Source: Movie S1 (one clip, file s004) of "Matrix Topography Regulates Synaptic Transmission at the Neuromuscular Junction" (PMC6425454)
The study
The authors grow mouse myotubes, from primary myoblasts or the C2C12 line, on Matrigel-coated poly(urethane acrylate) substrates that are flat or have grooves 200 or 1600 nm wide. Mouse neural stem cells are then plated on the myotubes and cocultured for 7 days. The authors ask how substrate topography affects the nerve-muscle interface.

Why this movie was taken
It belongs to the functional tests, in which cultures are filmed while glutamate (an excitatory neurotransmitter) or curare (a blocker of acetylcholine receptors) is added. Controls have no neural stem cells. The clip is unlabelled: the cell type, groove width, drug and presence of neural cells are not certain. The frames suggest a grooved substrate. Single panel, transmitted light on an inverted microscope, no fluorescent marker. The methods give 30 frames per second; no clock, scale bar or mark of drug addition is visible in the supplied frames.

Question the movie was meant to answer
Do the myotubes move during the recording, and does any movement change over time, when and where?

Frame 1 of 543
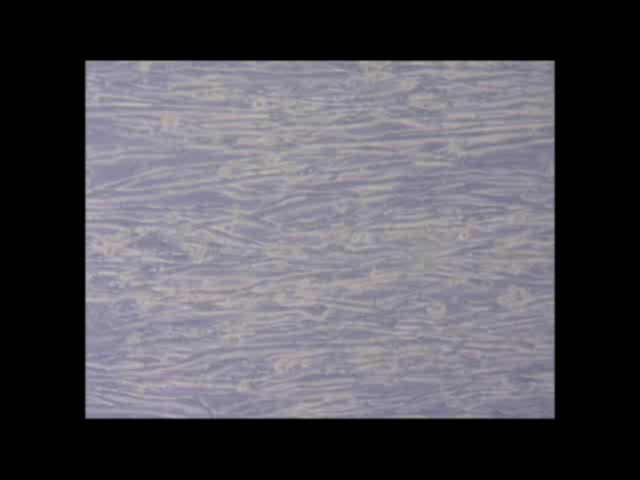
The culture is a dense sheet of skeletal myotubes, long multinucleated cells made when myoblasts fuse, and nearly all of them lie along one axis. That shared alignment fits contact guidance, in which adhesions and the cytoskeleton follow grooves, though crowding also aligns myotubes and the grooves themselves are not resolved. The small rounded, refractile bodies scattered over the sheet could be neural cells, unfused myoblasts or dying cells; transmitted light alone cannot identify them, nor show axons or synapses.

In a working neuromuscular junction, a motor axon releases acetylcholine, receptors on the myotube open, and the depolarised membrane triggers calcium release from the sarcoplasmic reticulum, so that actin and myosin shorten the cell. Glutamate should act upstream by exciting neurons, whereas curare blocks the acetylcholine receptors on the muscle. Myotubes can also twitch spontaneously without nerves, so movement by itself would not prove innervation; its timing relative to a drug would matter.

At this moment the myotubes are elongated and mostly continuous across the field, with narrow gaps between bundles and no widespread rounding or detachment, so the sheet looks structurally intact. A single frame cannot tell whether they are resting or contracting. Later frames must show cells shortening or tugging their neighbours, beyond compression artefacts that blur fine detail here.

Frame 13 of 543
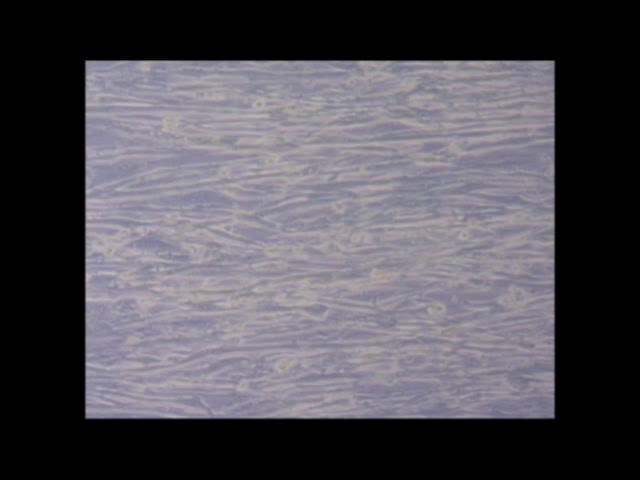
Some myotubes already seem to be working, in the first 0.4 seconds if playback matches the stated 30 frames per second. One strand, crossing the sheet past the curled cell beside the larger gap, slackens at about frame 10: its two halves, drawn slightly together just before, move apart again. At the same moment a second strand, on the far side of the forked myotubes, is pulled along its own axis. The forks and most of the sheet stay still, so the force comes from a few cells and not from movement of the dish. Compression is heavy in the first frames, so these small shifts alone would not be convincing.

Such pulls would need calcium release from the sarcoplasmic reticulum and cycling of myosin on actin in those strands. The images refresh only about five times a second, so the rise and fall of a twitch are not resolved. Activity alone does not show a nerve, since the muscle may be firing by itself.

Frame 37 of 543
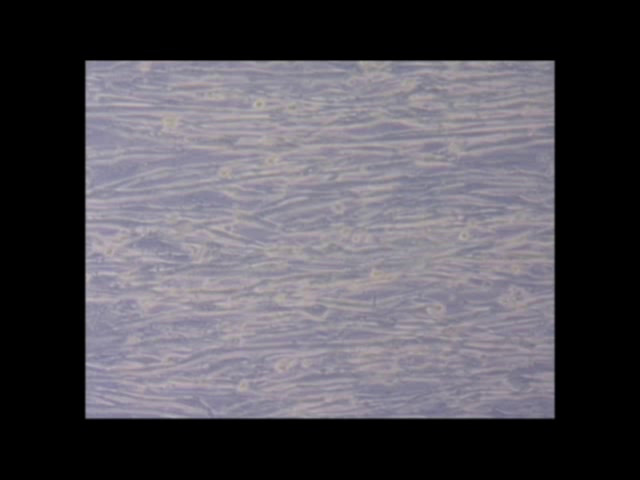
Two strands of myotubes are twitching. Over these 0.8 seconds or so, if playback is 30 frames per second, the strand past the curled cell shortens from about frame 16 and again from about frame 34, letting go between. Its two halves draw toward each other by about a fifth of a cell width in all, then part again, as expected when muscle contracts between anchored ends. The strand on the far side of the forked myotubes also slides along its axis and back, but on a different schedule. Each shift lasts one or a few successive images.

The forks, the small gap and most other myotubes hold still, so each strand behaves as a separate contractile unit, presumably because a calcium rise in one does not spread to its neighbours. Independent timing argues against one signal driving the whole sheet. It fits either separate spontaneous firing or nerve input to only some cells, and the movie cannot tell these apart.

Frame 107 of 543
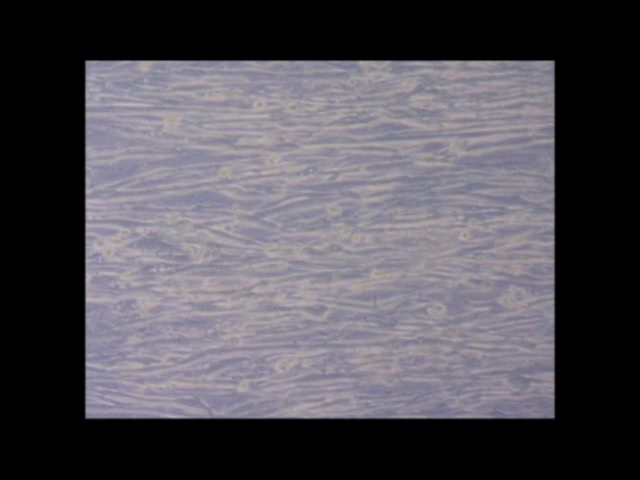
The strand past the curled cell keeps contracting, more slowly and with longer holds. Over the next 2.3 seconds or so, if playback is 30 frames per second, it is shortened around frames 52 to 63 and 82 to 99 and slack between. The far strand stays slack for about a second and a half, then shortens at about frame 94. Holds of half a second or more could be fused twitches, but twitching close to the image rate of about five a second could look like a hold. The forked myotubes and the rest of the sheet do not contract visibly.

One rounded cell near the centre creeps by a little under half its diameter, slantwise across the myotube axis. Two small bodies elsewhere, one of them over the larger gap, drift along the axis in the same general direction. This slow, one-way movement does not follow the twitches, so medium flowing over loosely attached cells probably carries them. Nothing here shows that a drug was added.

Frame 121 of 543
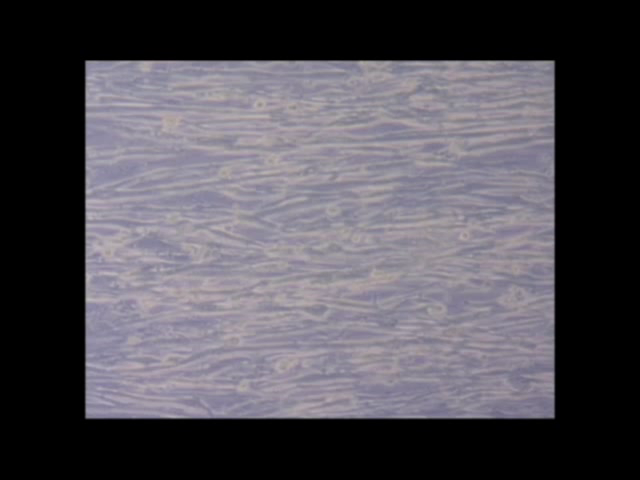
The active strands are between contractions for most of this half second. The strand past the curled cell stays slack from about frame 106 to 120, its halves apart, while the far strand holds its shortening until about frame 117 and then lets go. This pause, about 4 seconds in if playback is 30 frames per second, shows that the first strand does not fire as a strict metronome, although the slow image refresh could miss a brief twitch.

The forked myotubes, the S-shaped myotube on the far side of the curled cell's strand and the rest of the sheet remain still. Activity is therefore still confined to a few strands, probably because most myotubes are below firing threshold or too tightly held or immature to move visibly.

The loosely attached rounded cell near the centre barely moves over so short an interval. It need not have stopped, since its drift is slow, and neither strand's twitches carry it.

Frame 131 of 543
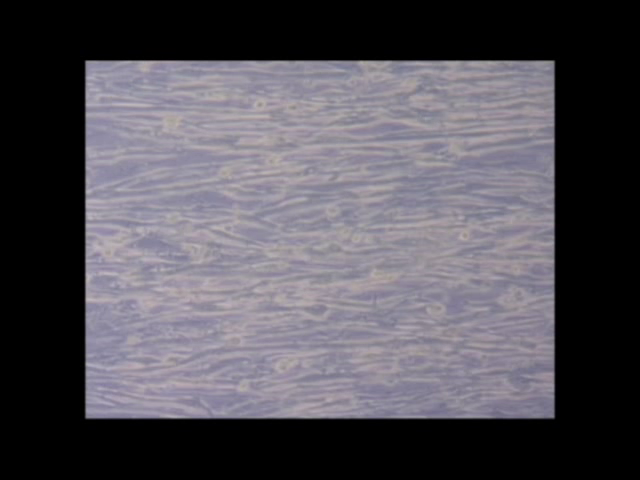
The far strand contracts again from about frame 124, and the strand past the curled cell has shortened once more by about frame 130, ending its pause. Both are active within this third of a second, about 4.3 seconds in if playback is 30 frames per second, yet neither starts with the other. Their membranes are probably firing separately, each releasing its own calcium and pulling on its own attachments.

The forked myotubes, the gap edges and most rounded cells hold their spacing meanwhile. Passive stillness there is informative: the moving strands are not simply towed by drift of the field. The loosely attached cell near the centre shows no clear step with either contraction. A difference in maturity, or in nerve contact, could explain why these strands fire and their neighbours do not.

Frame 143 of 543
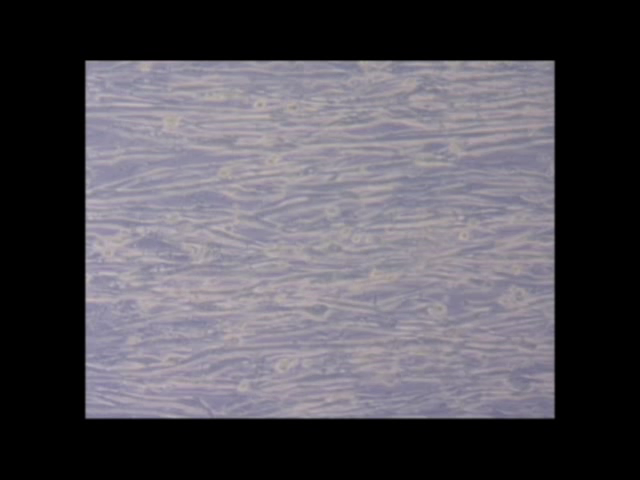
A third group of myotubes joins in. A strand beyond the S-shaped myotube, still until now, shortens at about frame 136 and lets go after frame 141, some 4.5 seconds in if playback is 30 frames per second. Its flanks draw toward each other along the axis while its middle shifts slightly sideways. The strand past the curled cell stays shortened through this and relaxes at about frame 142; the far strand has already relaxed.

A cell silent for over four seconds has probably reached firing threshold, through its own changing excitability or through new synaptic drive. A slow spontaneous rhythm with a long interval would look the same. The forked myotubes keep their spacing, so the new twitch is local. Nothing in view marks a drug, so this recruitment cannot be called a drug response.

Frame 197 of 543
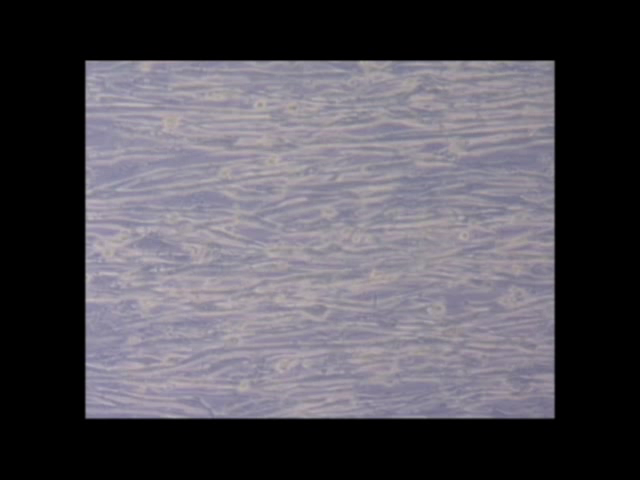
Three strands now contract on separate schedules. Over these 1.8 seconds, if playback is 30 frames per second, the strand past the curled cell shortens around frames 156 and 178 and again near the end. The far strand shortens four times, and the most recently active strand gives one longer pull from about frame 184 that is still held at frame 197. Short pulls look like single twitches; the long one could be a fused burst, with calcium kept high, or twitches too fast for about five images a second.

The forked myotubes and most of the sheet still do not move. The S-shaped myotube lying between two active strands stays quiet too, so contraction does not pass automatically to a neighbour.

The rounded cell near the centre drifts on by roughly a third of its diameter, now mostly along the myotube axis, without springing back. The twitching strands do spring back, so flow of medium is still the better explanation for this cell.

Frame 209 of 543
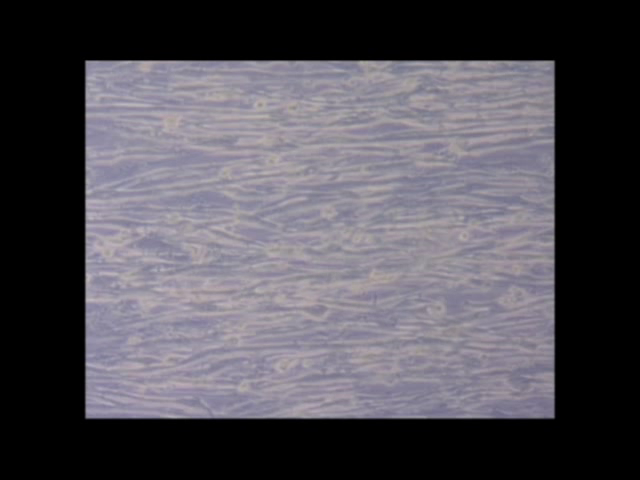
The strand beyond the S-shaped myotube relaxes after frame 201, ending a pull that lasted about 0.6 seconds if playback is 30 frames per second. The strand past the curled cell lets go at about the same time and has shortened again by frame 208. As it slackens, the far strand shortens, at about frame 202, then releases. Calcium must therefore be pumped back and myosin detach fast enough for the curled cell's strand to relax and fire again within about 0.2 seconds.

The simultaneous release of two strands could be coincidence, since they do not keep time elsewhere. The forked myotubes and the rounded cells resting on the sheet hold their spacing. The loosely attached cell near the centre shows no further drift over so short a time. What sets the separate rhythms, intrinsic firing or nerve input, is not visible.

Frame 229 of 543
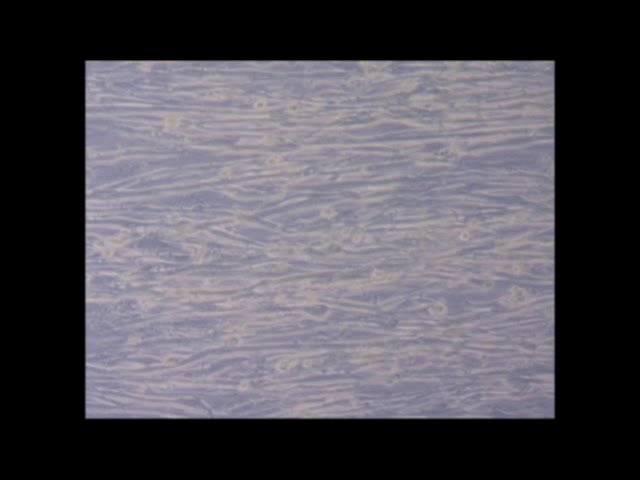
The strand past the curled cell now contracts quickly and regularly, shortening at about frames 208 and 220 and slackening between. That is an apparent 2.5 contractions a second if playback is 30 frames per second, against roughly 1.4 a second in the first few seconds. The far strand moves in the opposite phase, at about frames 214 and 226, and the strand beyond the S-shaped myotube twitches at those times as well.

The faster beat suggests that the membrane reaches threshold sooner after each twitch, whether through its own pacemaking or through stronger drive. The rate is uncertain, because one state per image is the fastest alternation this image rate can show and still quicker twitching would be strobed. For the same reason, the apparent alternation between strands does not prove that they are coupled.

The forked myotubes and the rounded cells do not contract or drift clearly, and the S-shaped myotube remains quiet.

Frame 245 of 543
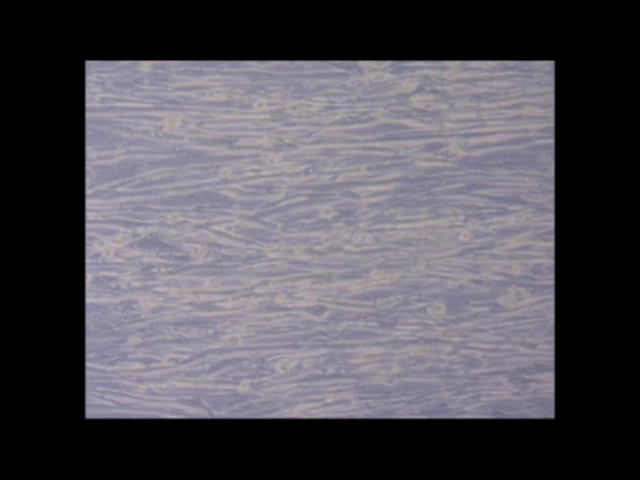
The strand past the curled cell keeps its fast rhythm, shortening again at about frames 232 and 244, with the far strand pulling between these times, at about frame 238. The strand beyond the S-shaped myotube holds its pull until about frame 237 and then relaxes. After about 8.1 seconds, if playback is 30 frames per second, three groups of myotubes are therefore active while the forked myotubes between them stay still.

Full return after each pull shows that calcium is cleared between contractions in the fast strand, so it is not in contracture. The S-shaped myotube has not contracted, although it looks just as elongated and attached; elongation and alignment alone do not predict which cells fire. Muscle with its acetylcholine receptors fully blocked could still twitch this way on its own, so the activity neither confirms nor rules out a working synapse.

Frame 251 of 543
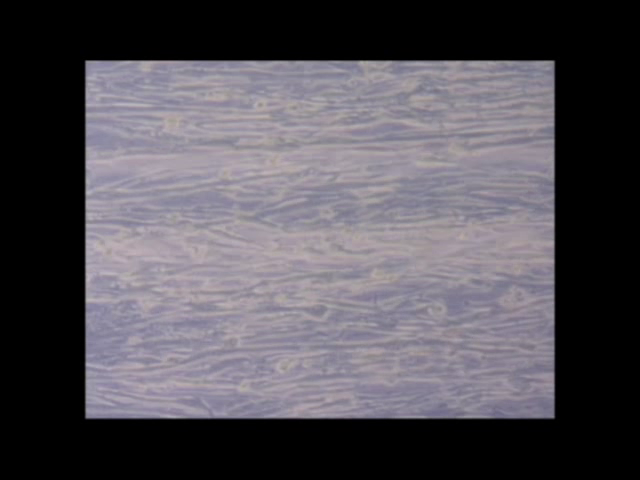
The strand past the curled cell finishes another shortening and slackens at about frame 250, keeping the quick rhythm of the last second, while the far strand pulls. At that moment, about 8.3 seconds in if playback is 30 frames per second, pale bands cross the whole field and wash out many cells.

The small gap near the forks seems to fill in, but the myotubes are probably not closing it, because the bands run across unrelated cells without moving their edges. A change in lighting, or an interruption of the recording, is likelier. It could have come from handling the dish, but no drug addition can be read from it.

The S-shaped myotube and cells farther along its line seem to shift slightly at the same instant. With contrast disturbed, this could be a weak first twitch or only the imaging. The state of any nerve input remains unknown.

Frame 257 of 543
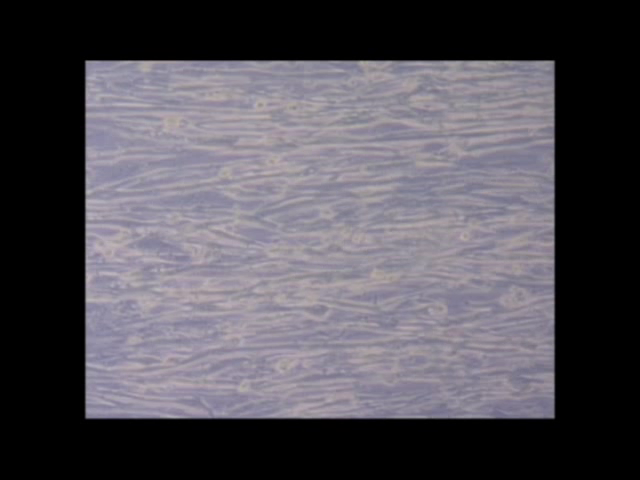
The strand past the curled cell stays slack through these 0.2 seconds, about twice as long as the slack phases just before. Its fast rhythm has therefore paused while the pale bands pass. The pause could be chance, a response to whatever disturbed the recording, or a twitch hidden between images; one interval cannot decide.

The small gap near the forks returns with the same outline as the bands clear, which supports the reading that the myotubes never closed it. Real closure would have required the bordering cells to slide together and apart. The slight shift of the S-shaped myotube is gone too, so it remains doubtful.

The loosely attached rounded cell near the centre lies where it did before the bands. The field and its cells are thus continuous across the disturbance, although a short gap in the recording cannot be excluded.

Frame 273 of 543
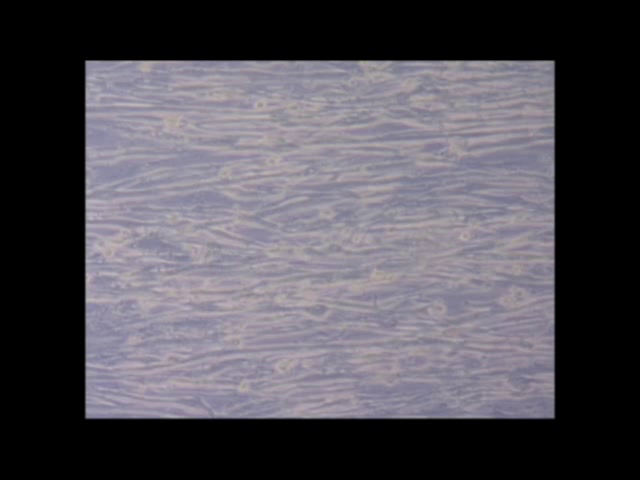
The S-shaped myotube makes its first clear contraction. From about frame 268, some 9 seconds in if playback is 30 frames per second, its bend flattens: one limb moves one way across the axis and the other moves back to meet it, each by up to about a fifth of a cell width. Tension along a curved cell pulls it straight in just this way. The pull is held to the end of the interval.

The strand past the curled cell resumes, shortening at about frame 262 and relaxing as the S-shaped myotube fires, while the far strand pulls again.

The S-shaped myotube had been quiet for about 8 seconds before the pale bands, and it fires about 0.4 seconds after they clear. That timing is suggestive, but its cause is unmarked. In another coculture, adding medium alone briefly stopped contractions (PMC7599749), so handling could also alter activity.

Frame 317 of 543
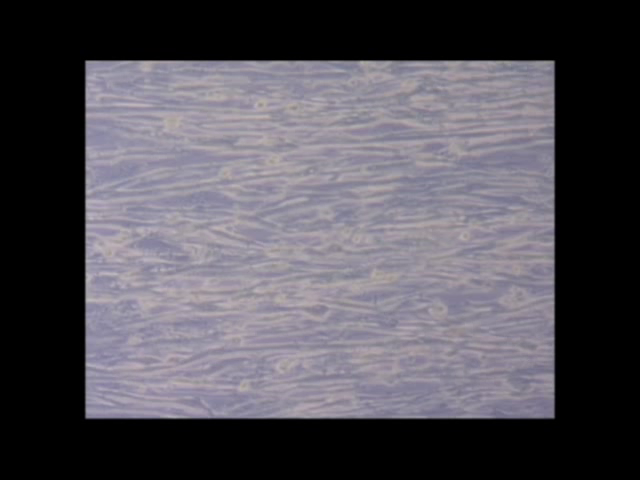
The S-shaped myotube relaxes after frame 279, its bend springing back, and contracts again briefly at about frame 310. Its first pull lasted about 0.4 seconds and the second about 0.2, if playback is 30 frames per second. Myotubes farther along its line shift toward it with each pull, so force is passed along the axis, through end-to-end contact or because they are parts of one long cell.

The strand past the curled cell shortens at about frames 280, 292 and 310, nearer one and a half times a second than the faster beat before the pale bands. The far strand and the strand beyond the S-shaped myotube also twitch.

Four groups of myotubes are now active, mostly on separate schedules. More cells firing fits rising excitability or excitatory drive, but recruitment by chance among slow spontaneous rhythms is also possible. The forked myotubes still do not contract.

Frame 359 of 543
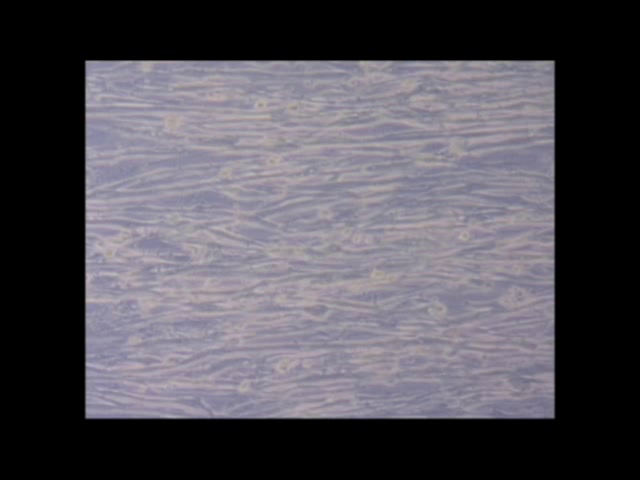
The S-shaped myotube rests throughout these 1.4 seconds, its bend back to its relaxed shape, while its neighbours stay active. The strand just beyond it contracts at about frames 316, 334 and 352, and the strand past the curled cell shortens at about frames 328 and 346. The far strand twitches as well. The S-shaped myotube lies between two active strands without following either, so their pulling alone does not trigger it.

Its longer rest, some 1.6 seconds between contractions if playback is 30 frames per second, contrasts with their intervals of about 0.6 seconds. Each cell seems to have its own threshold or its own source of drive. Twitches last one or two images at about five images a second, so durations and exact rates stay rough.

The forked myotubes keep their spacing. A small body away from the centre continues to drift slowly along the axis, still best explained by moving medium.

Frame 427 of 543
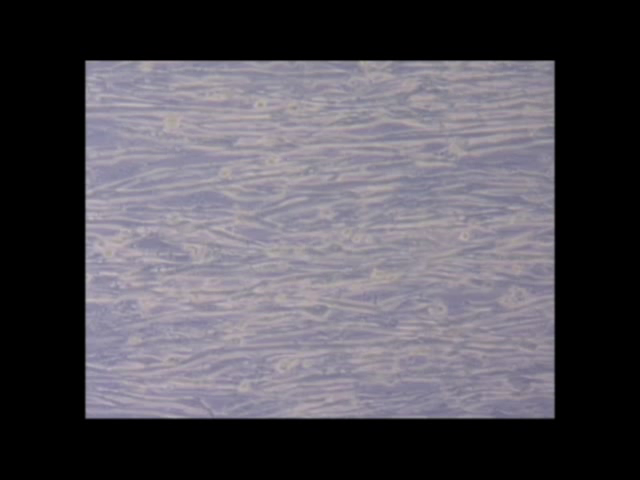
The S-shaped myotube contracts again at about frame 364, this time together with the strand beyond it, while the strand past the curled cell stays slack from about frame 358. Shared timing here does not show coupling, since these two cells fired apart earlier.

New biology stops at about frame 378, some 12.6 seconds in if playback is 30 frames per second. At the next frame the loosely attached cell and other drifting bodies jump back to where they lay just after the pale bands. From there the same contractions, in several strands and in the same order, run again with the same spacing: the S-shaped myotube's pulls at about frames 389 to 400 repeat those at 268 to 279. The footage is therefore being replayed. Independent cells would not repeat one another's exact history, nor would drifting bodies return together.

The later contractions in this interval must not be counted as more activity, and they carry no information about a drug.

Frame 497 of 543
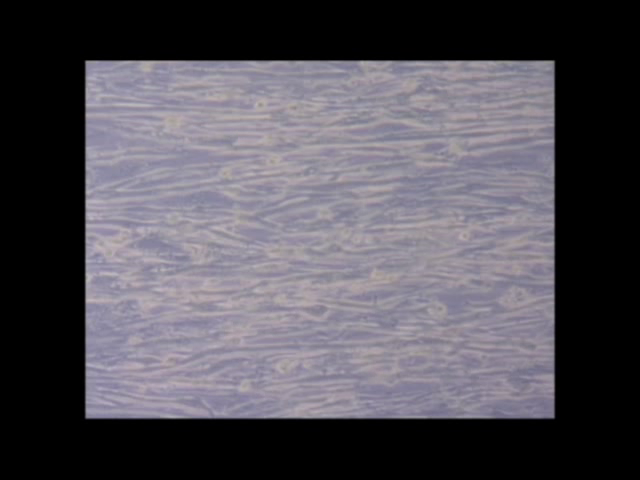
The myotubes go on contracting on screen, but nearly everything here repeats what they did about 4 seconds earlier. The S-shaped myotube flattens its bend at about frames 431 and 485, as it did at about 310 and 364, and the strands past the curled cell and beyond the S-shaped myotube repeat their twitches in the same order. The drifting bodies also retrace their earlier paths.

A real rhythm might recur in one cell, but four groups with different rhythms and several freely drifting bodies would not all repeat together. This stretch is therefore replayed footage. It neither adds to the contraction count nor shows that activity persists.

The forked myotubes again hold still. The star-shaped cell near them is the loosely attached rounded cell seen earlier, whose outline has become less ring-like over the details beneath, perhaps through a change of focus or attachment.

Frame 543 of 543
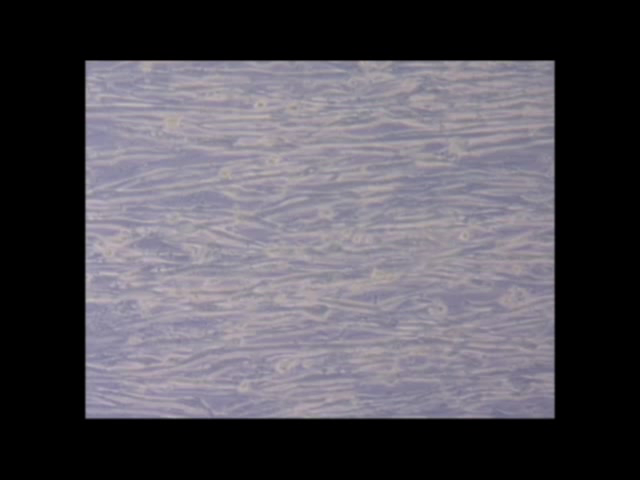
The recording ends with the same contractions replayed once more. At about frame 500 the drifting bodies jump back again, and the S-shaped myotube then repeats its first long pull, at about frames 505 to 516, while the other strands repeat the twitches that surrounded it. These 1.5 seconds therefore show nothing new, and the last frame is not the end of the observed biology.

The usable record is about the first 378 frames, or 12.6 seconds if playback is 30 frames per second. In it, the strand past the curled cell and the far strand twitched from the start, the strand beyond the S-shaped myotube joined at about 4.5 seconds, and the S-shaped myotube at about 9. Most of the sheet, including the forks, stayed still, without visible contracture or detachment. The contractile machinery works in at least these cells. Spontaneous firing, nerve drive or a drug could each explain the added activity, and the movie cannot choose among them.

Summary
The culture is a sheet of aligned, multinucleated myotubes. In an innervated sheet, motor axons release acetylcholine, its receptors depolarise the myotube, and calcium from the sarcoplasmic reticulum lets actin and myosin shorten the cell. Myotubes can also twitch without nerves: in one engineered muscle, twitch rate did not differ significantly with or without motor neurons, and curare reduced it only with them (PMC4605379).

Here several groups of myotubes contract while most of the sheet stays still. A strand past the curled cell and another on the far side of the forks twitch from the start. A third strand joins at about 4.5 seconds, if playback is 30 frames per second, and an S-shaped myotube at about 9. Their parts draw together along the axis, or bends flatten, by about a fifth of a cell width, then return. The groups mostly keep separate time.

Rounded bodies drift slowly one way, probably carried by medium. Pale bands cross the field at about 8.3 seconds. From about frame 379 the footage replays what followed the bands, and from about frame 500 it does so again, so the new record lasts about 12.6 seconds.

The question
The myotubes do move, and the movement changes. The strand past the curled cell contracts from the first half second, at roughly 1.4 times a second at first, apparently 2.5 a second from about frame 196 to 250, then about 1.5. The strand beyond the S-shaped myotube first moves at frames 136 to 141. The S-shaped myotube first clearly contracts at frames 268 to 279, then at 310 to 315 and 364 to 369. The forks barely move.

Images refresh only about five times a second, so rates and durations are rough and faster twitching could be strobed. Contractions after frame 378 are repeats. The increase in active cells fits excitation, but spontaneous firing could do the same. Complete arrest is not seen. Without a known drug, time of addition or matched control, the cause cannot be decided.

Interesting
1. The S-shaped myotube is silent for about 8 seconds, then fires soon after the pale bands clear. It may have been excited by an added drug or by handling, or have a slow rhythm of its own. I am confident of the order, not of the cause. Marked additions of glutamate and of medium alone, with calcium imaging and then curare, would separate these.

2. Neighbouring strands contract independently, so the sheet is not one coupled unit. Each may pace itself, or be driven by different axons. The independence is fairly certain, the source unknown. Faster imaging with a membrane-voltage or calcium reporter, tetrodotoxin and curare, and labelled axons would test it.

3. Most of the aligned sheet, including the forks, does not visibly contract, so alignment alone does not make a myotube active. Quiet cells may be unstimulated, immature or held by adhesion. Direct electrical stimulation, alpha-actinin staining and traction force microscopy would locate the missing step.

